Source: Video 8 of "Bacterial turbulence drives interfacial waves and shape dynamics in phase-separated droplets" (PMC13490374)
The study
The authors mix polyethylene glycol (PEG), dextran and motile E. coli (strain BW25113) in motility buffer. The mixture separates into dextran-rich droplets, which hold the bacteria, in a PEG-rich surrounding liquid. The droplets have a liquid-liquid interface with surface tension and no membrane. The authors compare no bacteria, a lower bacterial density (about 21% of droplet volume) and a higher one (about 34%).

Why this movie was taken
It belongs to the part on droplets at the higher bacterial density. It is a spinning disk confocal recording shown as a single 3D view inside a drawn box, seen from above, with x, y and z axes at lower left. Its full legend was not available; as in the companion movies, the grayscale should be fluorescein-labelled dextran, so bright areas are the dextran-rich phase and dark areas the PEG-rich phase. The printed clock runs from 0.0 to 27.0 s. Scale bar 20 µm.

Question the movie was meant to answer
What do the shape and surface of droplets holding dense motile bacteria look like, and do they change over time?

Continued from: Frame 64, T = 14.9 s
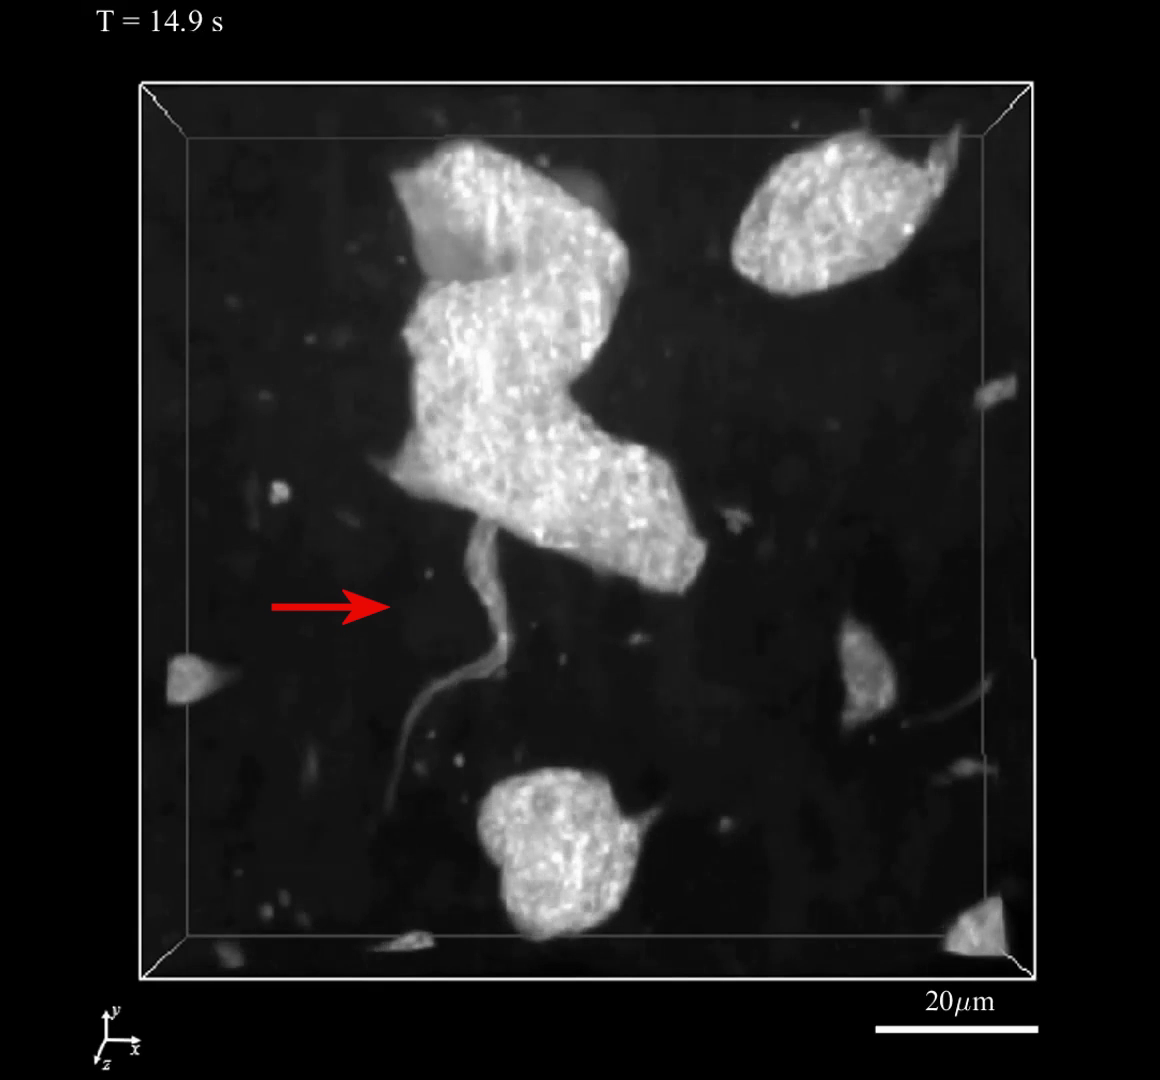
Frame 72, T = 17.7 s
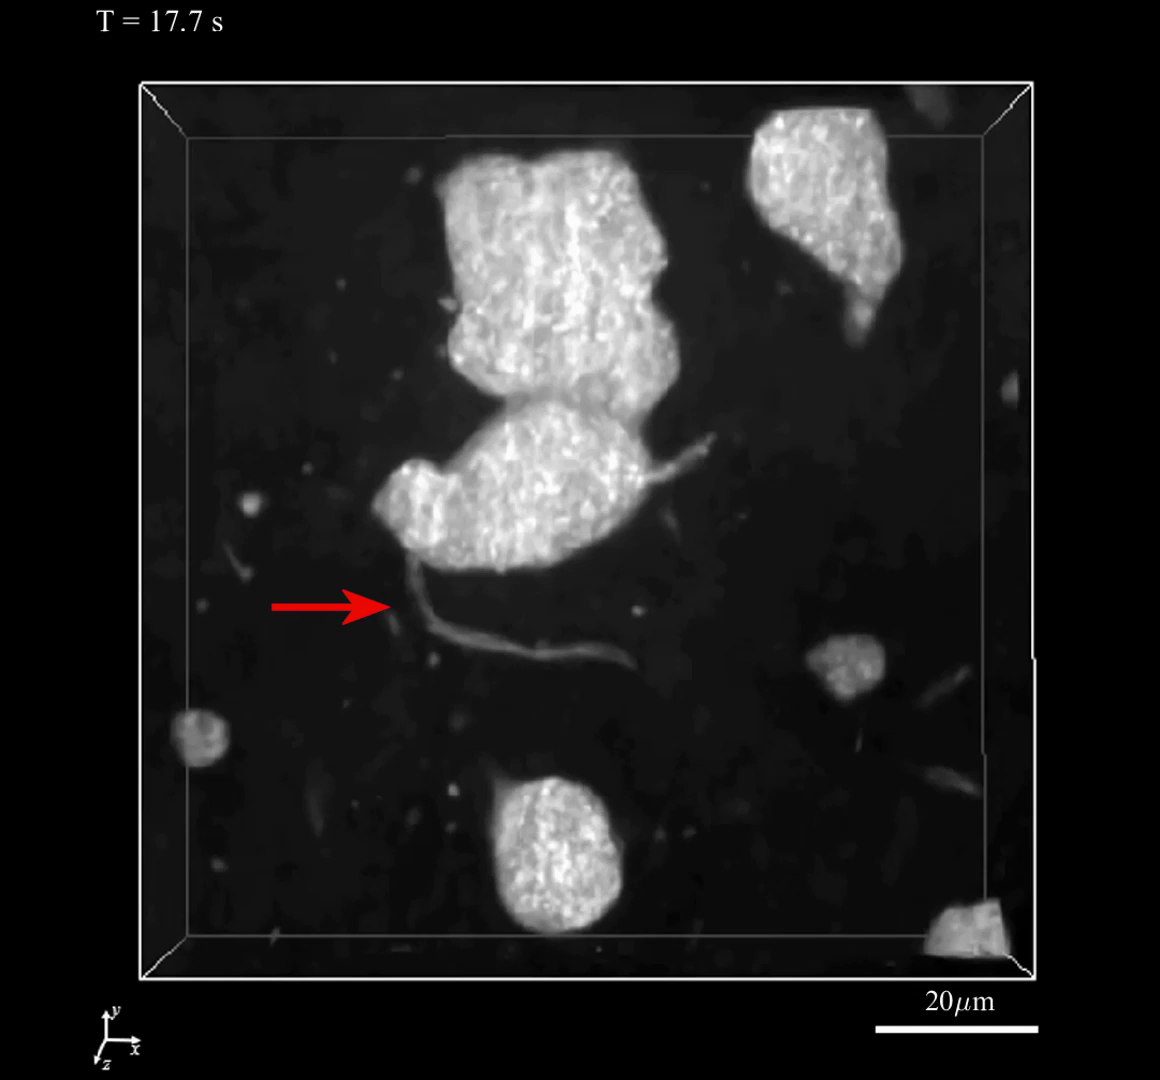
The bacteria probably keep extending the second tube while its outer part is lost. Its kink sharpens, then the stretch beyond it reduces to faint scraps lying where that stretch had been, suggesting it pinched off or thinned beyond detection. The kink becomes the new tip and advances sideways about 10 µm in 1.4 s, near 7 µm/s, so cells there may have kept swimming straight through the bend. The surviving tube grows from roughly 16 to 34 µm as its base slides along the body.

On the opposite flank, the lower lobe tapers to a cone, then a tube about 9 µm long; its tip barely advances while the body withdraws about 7 µm, another trailing tube. The central body now forms a block and an ovoid, probably still joined by a dim, deeper neck, so division is not shown.

The lower neighbour sprouts a point, then reabsorbs most of it, while two small droplets become rounder: pushing and tension alternate.

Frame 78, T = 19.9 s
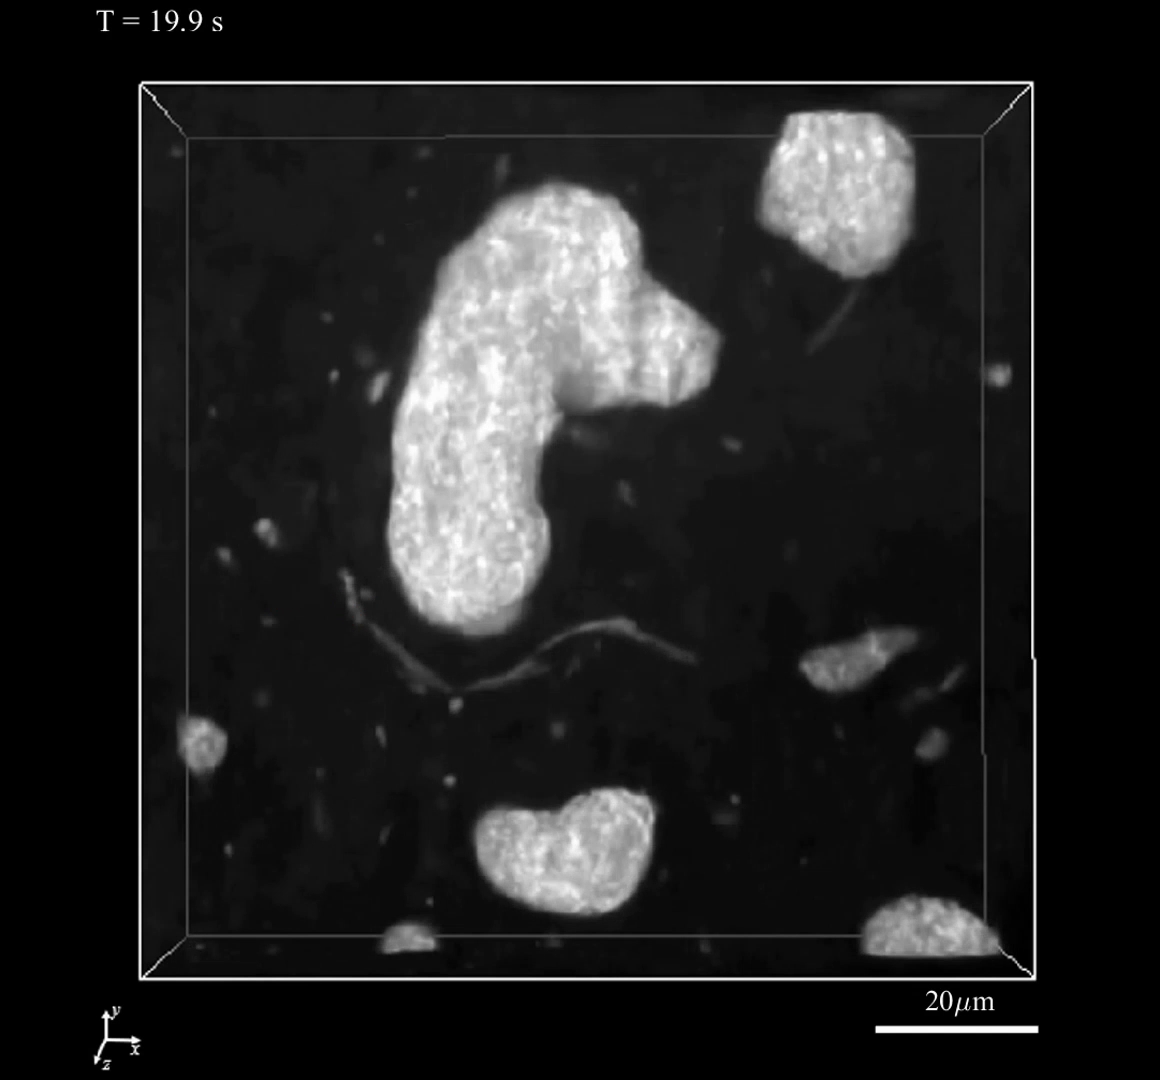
The bacteria-packed central body appears to abandon its second tube as it reshapes. The body's corner at the tube's base stays sharp until 19.1 s, then rounds off and pulls back about 4 µm by 19.9 s, leaving the tube's near end separated by several micrometres with no visible link. The tube lengthens from about 34 to 52 µm and bends into a V just beneath the body's advancing lower end. Liquid pushed ahead of that end probably bends it; cells inside may still help stretch it and keep it from beading.

The block and ovoid form one broad band by 18.4 s, so they were joined, as suspected. Between 19.1 and 19.9 s the band's middle shifts sideways about 10 µm, switching its main hollow to the opposite flank: probably a collective change in pushing direction, though depth overlap could exaggerate it. The outline changes more here than in ordinary steps, so more time may have passed than the clock shows, and I give no speed.

The trailing flank tube fades away. The upper neighbour rounds, reducing its tail to a thread, while the lower one becomes notched and a small droplet elongates, so pushing and tension still compete at every size.

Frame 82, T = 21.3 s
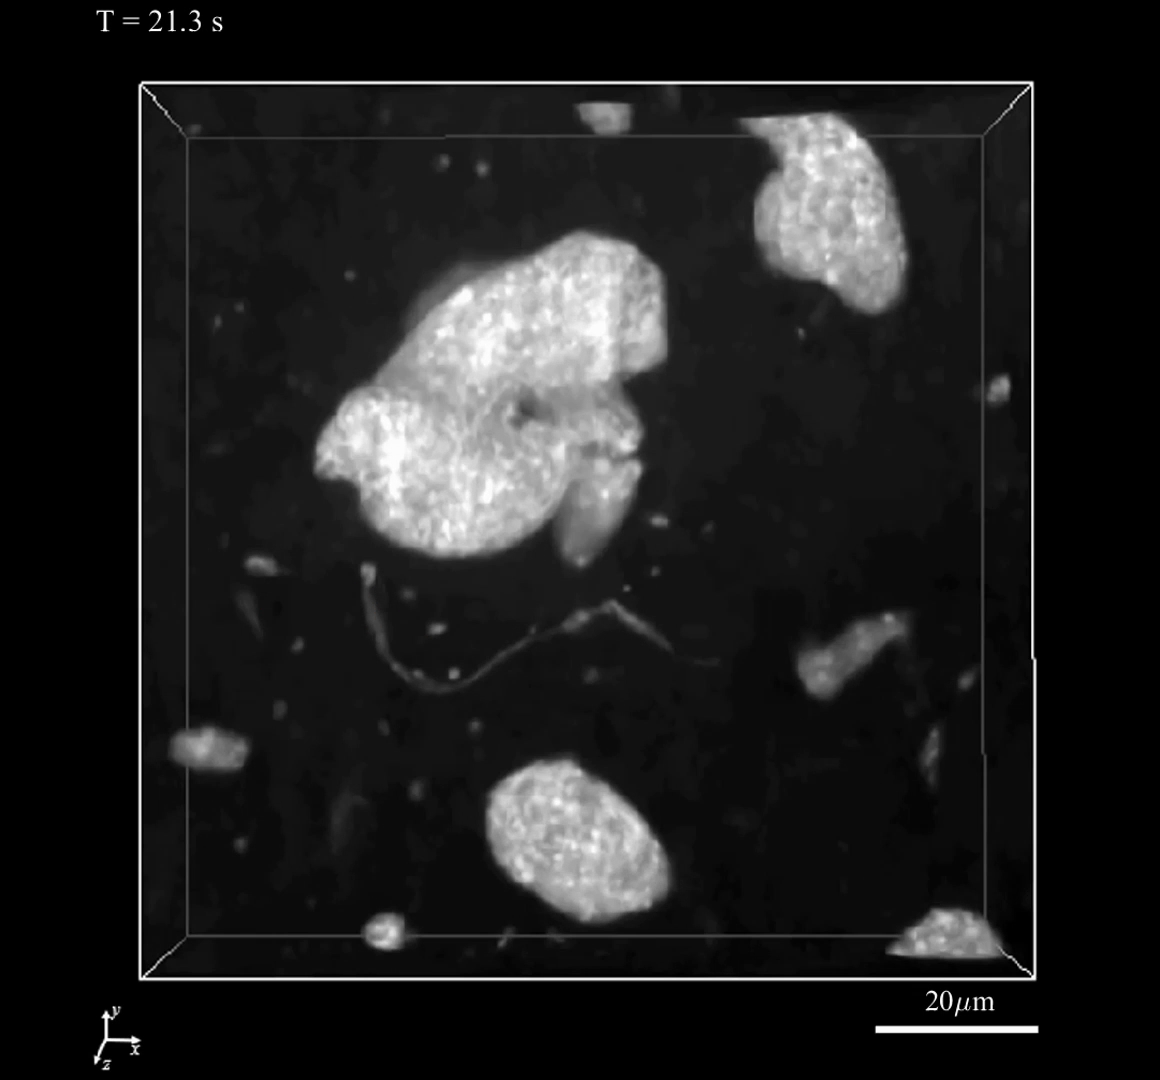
Crowded bacteria in the central droplet probably push its arms together and fold the band into a compact cluster, shortening its longest dimension from about 57 to 49 µm. The lower end pulls back roughly 10 µm while a lobe beside it bulges outward about 9 µm. The 20.6 s image repeats the previous one, so I average this over 1.4 s, near 7 µm/s. A dark pit about 4 µm across now lies between the folded parts: PEG-rich liquid may be trapped as they close around it, though overlap at different depths could look the same. A pointed lobe about 13 µm long lies beyond a narrow cleft, and its attachment is unclear.

The abandoned tube remains continuous, its V relaxing into a U and parts shifting after the withdrawing body, which supports coupling through flow. A small swelling at its near end may be tension gathering dextran there.

The lower neighbour erases its notch to become ovoid, while the upper one gains a horn and hollow, so neighbours still change independently.

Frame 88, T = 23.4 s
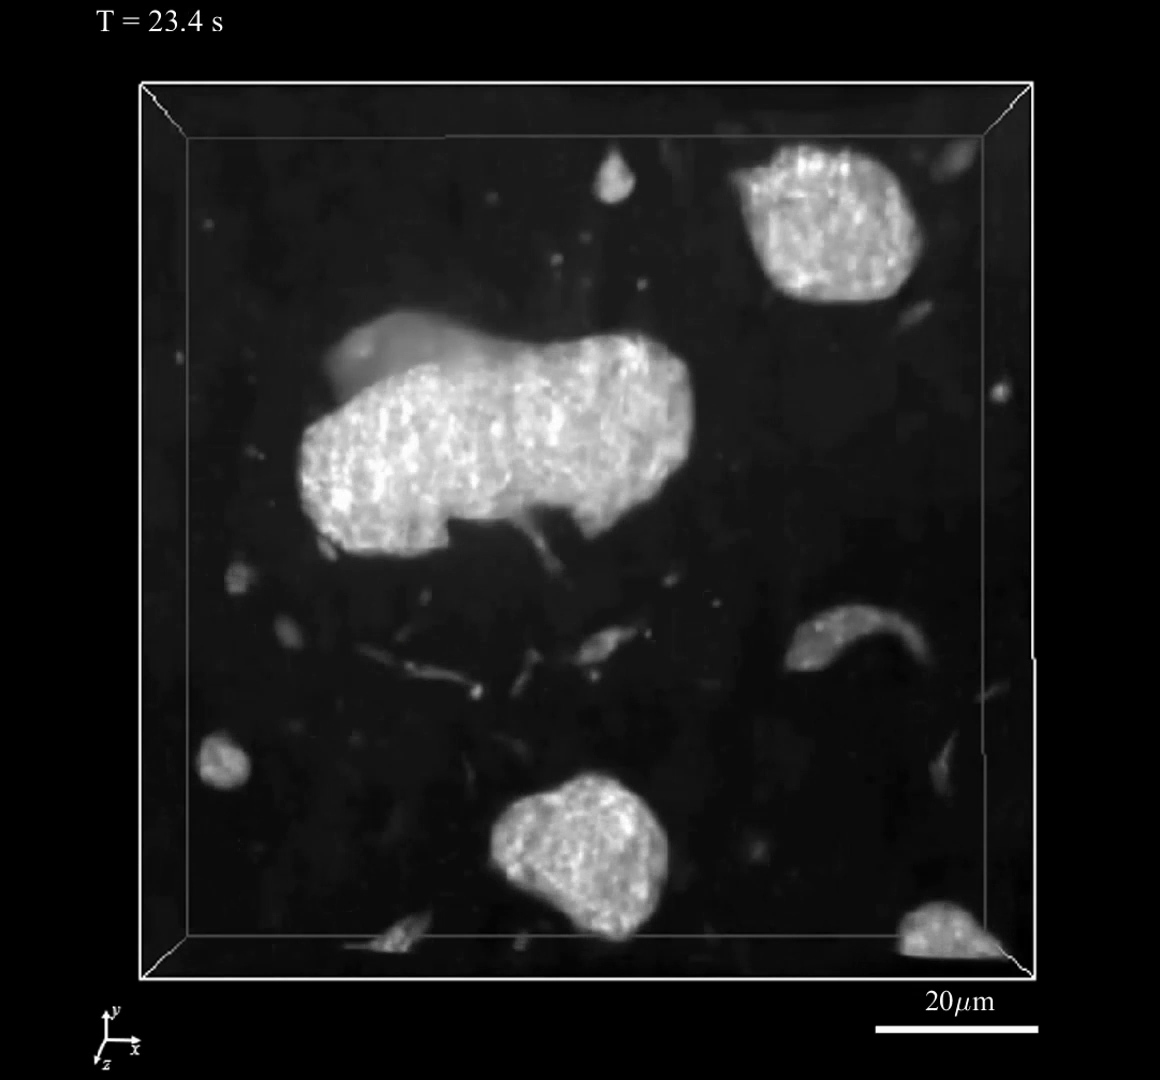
Bacteria in the central droplet probably keep pushing its lobes over one another until the folded cluster merges into a broad bean about 48 µm long. The dark pit is gone by 22.0 s, so it either closed or was overlap at different depths; lasting trapped PEG is not supported. A dim, deep lobe swings out about 8 µm in 0.7 s, then broadens into a smooth back. The pointed lobe is largely taken back into the body, leaving a thread about 8 µm long near its former tip. That favours attachment and another trailing tube.

The abandoned tube first kinks sharply, still continuous, then is seen only as separate pieces at 23.4 s, some swollen. Tension probably broke it, as expected for a liquid thread without enough internal support, though faint links may be undetected.

The upper neighbour loses its hollow and rounds while the lower one gains a hollow. A tiny round droplet becomes a pointed spindle, so activity persists even at that size.

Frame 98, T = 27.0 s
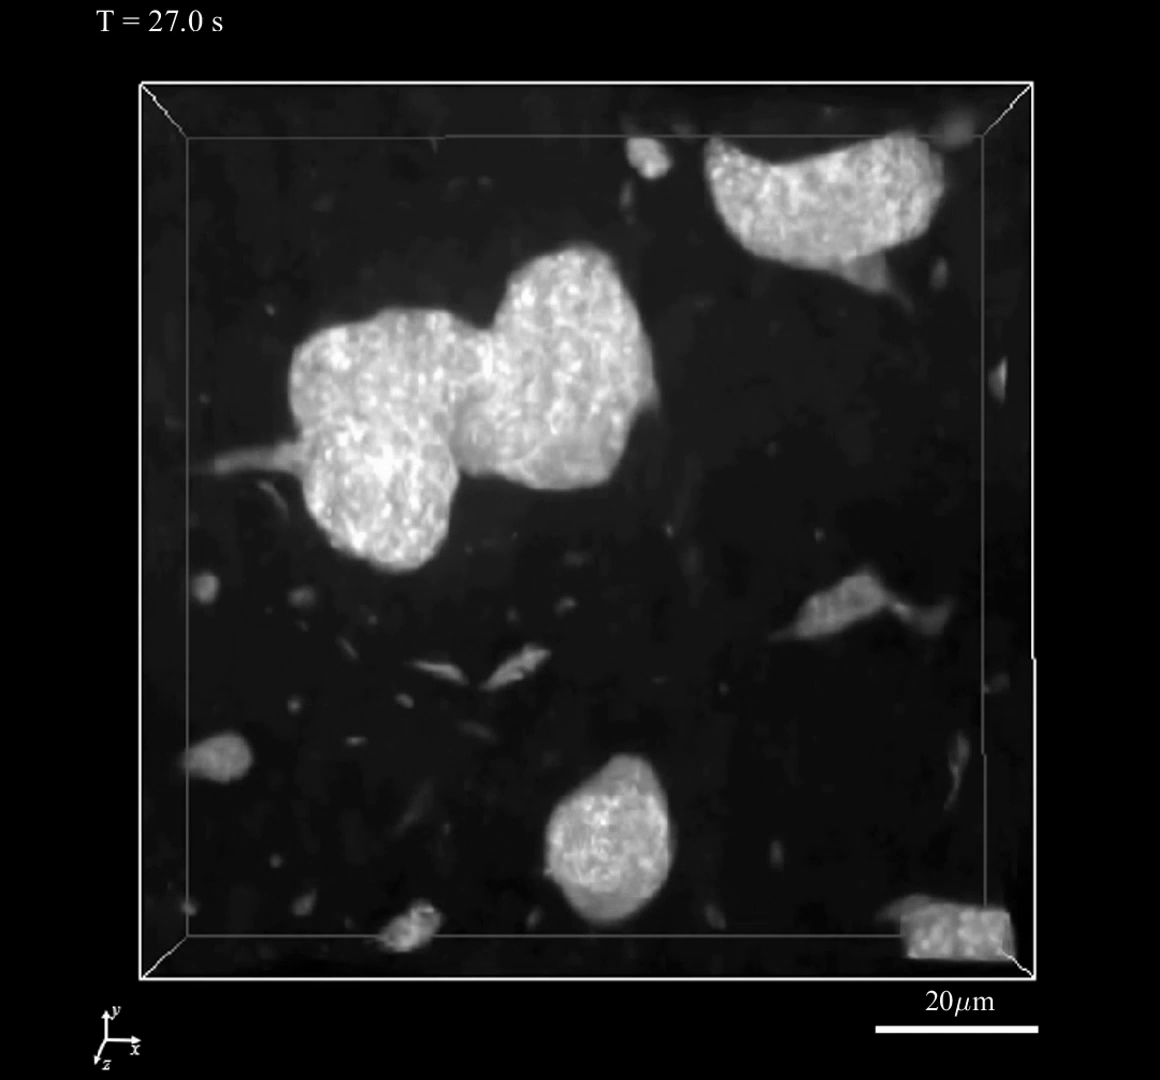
Crowded bacteria in the central droplet probably push its parts in diverging directions, splitting the bean into three lobes without dividing it. The body first tapers at one end; the 25.5 s image repeats 24.8 s, so the next change averages over 1.4 s. The opposite block rises about 11 µm, near 8 µm/s, and a cleft opens. By 27.0 s the lobes still share a bright bridge roughly 19 µm wide. A tube about 12 µm long leaves the flank; its tip advances about 5–7 µm in 0.7 s as the small lobe behind it disappears, suggesting both pushing and withdrawal.

The abandoned tube's remains stay divided at first: at 24.8 s a smooth thread about 21 µm long lies a few micrometres from a hooked, swollen piece, with no visible link. By 26.2 s they look continuous over about 23 µm through one swelling, so the pieces may have touched and fused, or overlapped. By 27.0 s two separate spindles about 7 and 9 µm long are left, consistent with tension collecting dextran and breaking the thread.

The lower neighbour rounds, then becomes egg-shaped, while the upper bends into a crescent. At 27 s the droplets have not settled, supporting sustained bacterial driving over passive relaxation.

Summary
Motile E. coli at about 34% of volume fill membrane-free dextran droplets. Their combined flagellar thrust probably deforms an interface with very low tension, while tension smooths, retracts and pinches what they push out. The cells themselves are never resolved. The central droplet is lobed at 0.0 s, hooked around a deep hollow at 8.5 s, zigzag and over 60 µm long at 14.9 s, a bent band at 19.9 s and three joined lobes at 27.0 s. Lobes and edges often move at 7–10 µm/s, comparable to the 8–12 µm/s mean speeds of E. coli in dilute buffer and polymer solution (PMC4938119).

The droplets also send out tubes. The lower neighbour's tube, some 25 µm long at 6.4 s, thins and apparently pinches off by 10.6 s. The central droplet's tube advances from 11.3 to 14.9 s, loses its outer part by 17.7 s, separates by 19.9 s, is in pieces at 23.4 s and is reduced to two spindles by 27.0 s. A small droplet's tail detaches at 2.1 s and breaks into pieces by 7.1 s. Two upper neighbours probably coalesce by 11.3 s, and the merged body keeps deforming. Nothing settles within 27 s.

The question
At this density, droplets are mostly irregular, with lobes, hollows, horns and thin tubes, and both shape and surface change within about a second. The movie answers this clearly for outlines: compare 0.0, 8.5, 14.9, 19.9 and 27.0 s for the central droplet, and 6.4 and 14.9 s for tubes. Rounder shapes, such as the lower neighbour at 26.2 s, are brief.

It answers the cause only partly. Repeated new hollows and differently deforming neighbours favour bacterial driving over relaxation or shared flow. The study's companion recording at lower density, in a similar view, supports a role for density: its large droplets stay close to round (median length-to-width 1.1, against 1.7 here), with gentle flattening and no tubes seen in frames sampled across 74 s. Neither recording labels cells or includes non-motile bacteria, so motility itself is not isolated. Fine surface texture and true 3D connections stay uncertain, because one view overlaps depths. Five images repeat the one before (0.7, 5.7, 20.6, 22.7 and 25.5 s), and unusually large changes at 10.6–11.3 s and 19.1–21.3 s may hide missing images, so speeds there are unreliable.

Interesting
First, tubes seem to form in two ways: tips advance (about 8 µm/s, 11.3–14.9 s), or the body withdraws and leaves a thread (10.6 and 17.7 s). The first suggests files of swimmers, the second dragging or pinned ends. I am fairly confident of the distinction, less of the mechanisms. Labelling cells and flagella and tracking tube tips would test it.

Second, thin threads last unequally. The separated central tube stays slender for at least two seconds (19.9–22.0 s), then breaks and ends as pointed spindles rather than round beads; the small droplet's thread breaks between 6.4 and 7.1 s and draws up into a blob. Cells inside may brace some threads, though very low tension or viscosity could also slow breakup, so stabilisation is not shown. Confidence is low to moderate; compare cell-free threads and immobilised cells, and measure tension.

Third, the central body reverses its bend, its main hollow switching flanks between two successive images (19.1 and 19.9 s). This could reflect collective reorientation of aligned cells, but depth overlap or missing time may exaggerate its speed. Confidence is low to moderate; imaging cell orientation and flow in 3D, with smooth-swimming mutants, would test it.

